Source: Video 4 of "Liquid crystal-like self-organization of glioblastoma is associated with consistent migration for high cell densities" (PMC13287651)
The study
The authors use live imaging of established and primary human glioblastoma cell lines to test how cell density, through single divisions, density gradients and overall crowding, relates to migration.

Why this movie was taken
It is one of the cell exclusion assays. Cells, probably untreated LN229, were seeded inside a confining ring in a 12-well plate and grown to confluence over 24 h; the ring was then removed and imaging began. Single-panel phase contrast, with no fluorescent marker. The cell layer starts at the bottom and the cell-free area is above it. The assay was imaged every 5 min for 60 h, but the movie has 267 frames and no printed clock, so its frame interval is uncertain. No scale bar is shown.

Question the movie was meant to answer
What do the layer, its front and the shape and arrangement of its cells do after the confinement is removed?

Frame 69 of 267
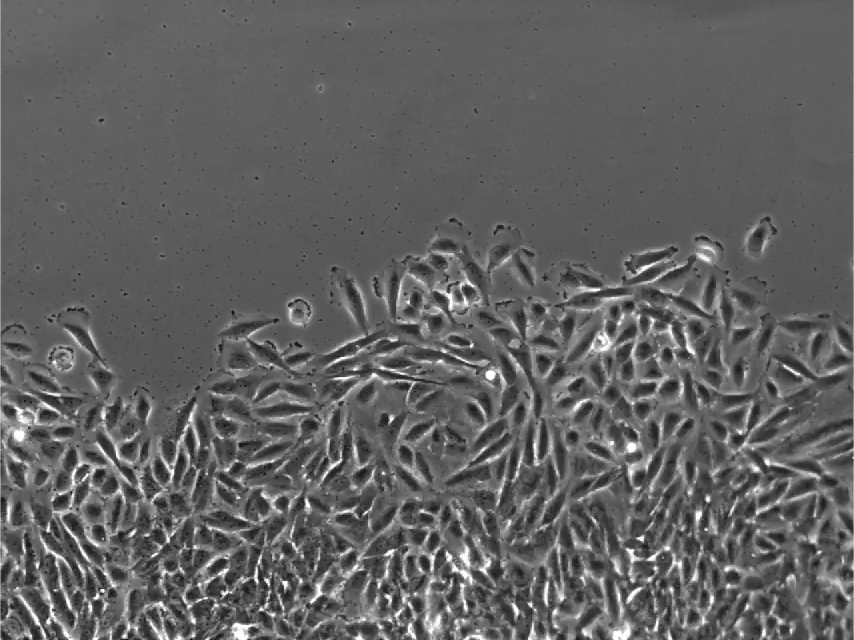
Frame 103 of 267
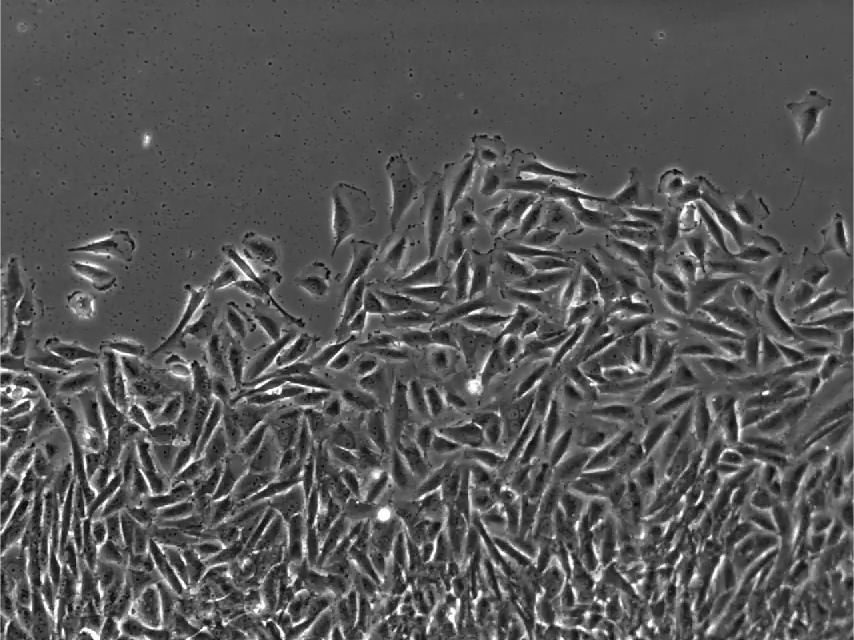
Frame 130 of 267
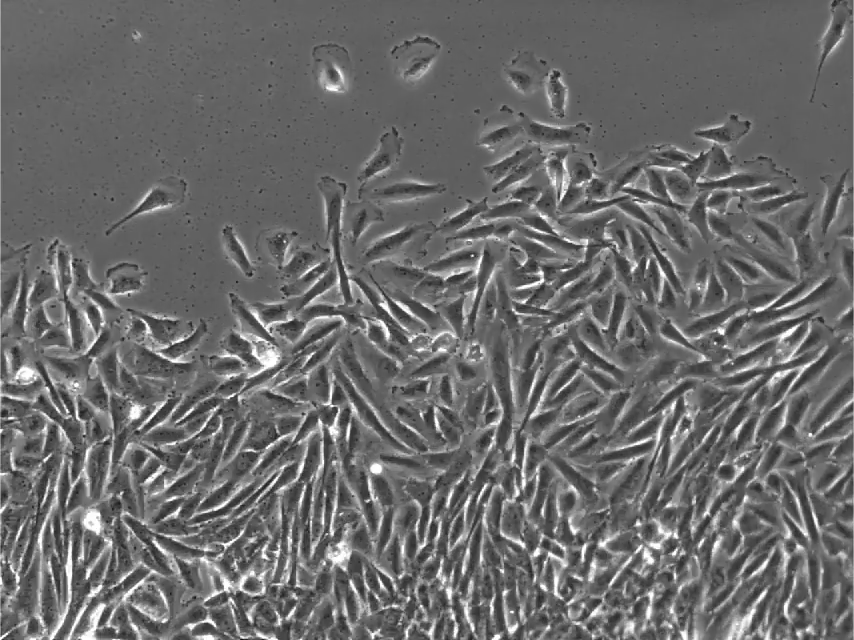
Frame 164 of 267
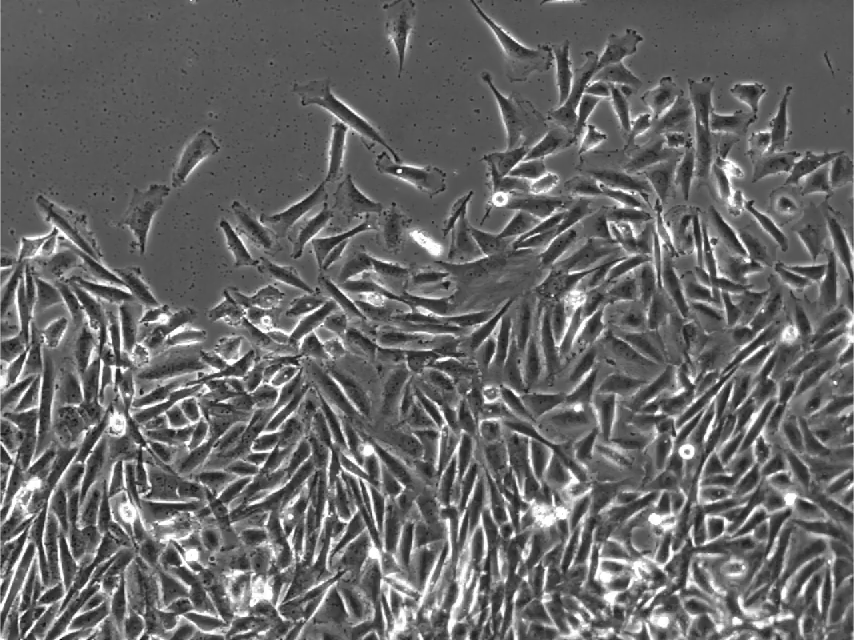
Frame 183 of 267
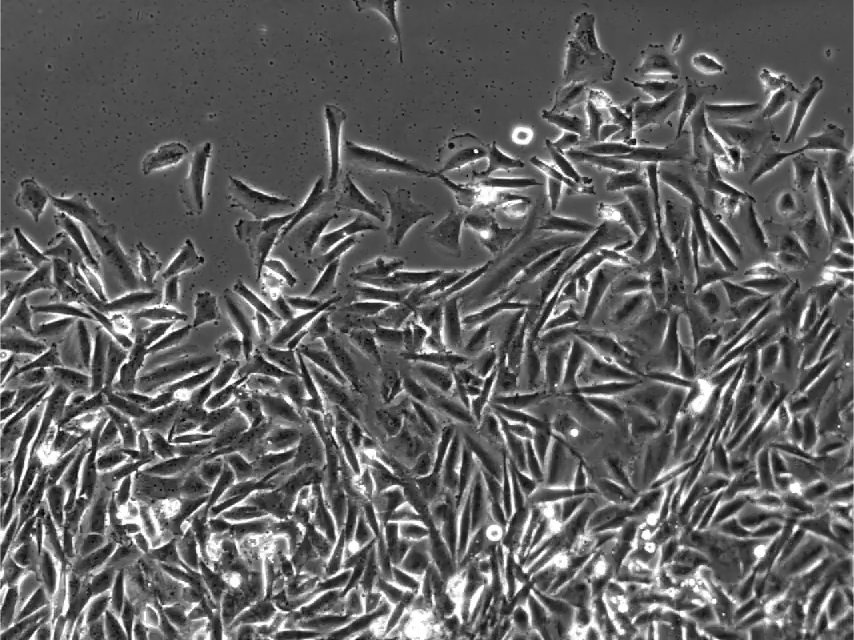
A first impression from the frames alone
Four changes cluster in time, as if the sheet switches state before free space runs out. By the notes' measurements, the low margin nearly stops (from about frame 110), the count of cell bodies levels off (about 115), rear-zone alignment peaks (about 121) and granular rounded bodies begin to accumulate (from about 109, obvious by 137). Open substrate still lies in front of the low margin, so lack of room does not explain the stall. One shared cause, such as delayed growth arrest, damage or medium depletion, would tie the four together. Density relaxing below a threshold is a purely mechanical alternative. The coincidence is observed; the shared cause is inference.

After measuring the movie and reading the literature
A sheet that nearly stopped dividing slowly stalls
The apparent mid-movie "switch" in this glioblastoma sheet is better read as the gradual run-down of a sheet in which cell division has become rare, and the movie may be the drug-treated one filed under the untreated label.

When a crowded sheet is released it can advance by making cells or by spreading those it has. This movie looks mostly like the second, which explains much of the reported cluster.

Of four reported changes, two hold. The low margin slows sharply at frame 111 [103-120], and rear alignment climbs to about 0.57 and turns over at 115-120. Bright bodies rise regionally, first on the left and in the rear. Whole-field cell count shows no break; it is rear density that stops falling, at 115 [109-122].

A sheet-wide switch is not seen. The right margin keeps its pace through the window, and only 2 of 7 column bands along the front break inside it. Outward flow in the rear fades without a step.

Division becomes rare early. Mitoses are plain at frames 10-15. Of all 22 round candidates from frames 60-130, one is a clear division, at 121-125. The companion movie MOESM5 gave 314 candidates over the same frames; about 8 of 24 sampled show mitotic rings. This scoring was by eye and unblinded, and it replaces my earlier statement that no division was recognised.

The source paper reports that mitomycin-treated LN229 sheets stop expanding as their density gradient flattens, while controls continue. The two area curves resemble that figure: early lead, crossing, plateau. The simplest reading is that this file is the treated sheet and MOESM5 the control, opposite to the captions. I give that about 75%. It cannot be tested here, and the plateau height and timing match only roughly.

Some measurements go against a treatment-specific story. Bright bodies rise earlier and higher in MOESM5; its local alignment also rises and falls; its rear speed also halves; and the paper shows untreated confluent LN229 slowing. So the bright bodies cannot be assigned to drug damage without a death marker. What separates the two fields is scarce division, a flat cell count, a stalled low margin and stronger rear alignment.

The shared-cause idea is therefore partly right: a stall following scarce division is plausible, and already published. A discrete switch in frames 97-137 is not supported. The unreported remainder, transient alignment along the direction of advance, rests on one field against one sister field; stretching as its cause is inference. Supplementary figure images S6, S7 and S9 could not be opened.

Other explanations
1. Discrete sheet-wide switch at 97-137 (about 5%). For: low margin, rear order and rear density break within about 10 frames. Against: 2 of 7 front bands break in the window, area breaks at 138, rear flow has no step, and round bodies had fallen by about frame 40.
2. Untreated LN229 in poor health or depleted medium (about 18%). For: the caption; one division at 121-125. Against: division becomes rare too early for simple depletion, and MOESM5 keeps dividing. A poor well is not excluded.
3. Mechanical relaxation of density. This is the proximate mechanism under either label and the paper's own account; I measured rear density and flow, not cell-size gradient. It does not explain the bright bodies.
4. Artefact (about 2%). Brightness drifts, but onset holds at two thresholds after background matching. The mid-column front trace is noisy after frame 140.

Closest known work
PMC13287651 (source, opened): nearest. Same assay, same arrest, same density-gradient explanation. Left over as new: only the transient rear alignment and the probable file exchange.
PMC5990758 (opened, passages): mitomycin-treated MDCK strips spread and thin after release; drug rinsed out to avoid toxicity reported for 12 h exposure. Same: expansion without division. Differs: epithelial, steady migration for a day or more, velocity rising with cell radius.
PMC13494834 (abstract only): released epithelial monolayers converge on one final size and density.
PMC11459176 (abstract only): model of nematic order from shear-aligning cell flows.

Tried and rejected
- Sharp switch: front breaks scatter over 97-171; rear flow has no step.
- Whole-field count plateau at 115.
- My first claim of no divisions at 60-130, from 12 of 22 candidates: scoring all 22 found one.
- Bright tracks as a direct division count: debris dominates late.
- Granular bodies as specific drug damage: MOESM5 has more bright bodies, earlier.
- The 245 threshold (clipping) and log-brightness breakpoints at 46-70 (unstable).
- A first measurement script returned nothing and was rerun.

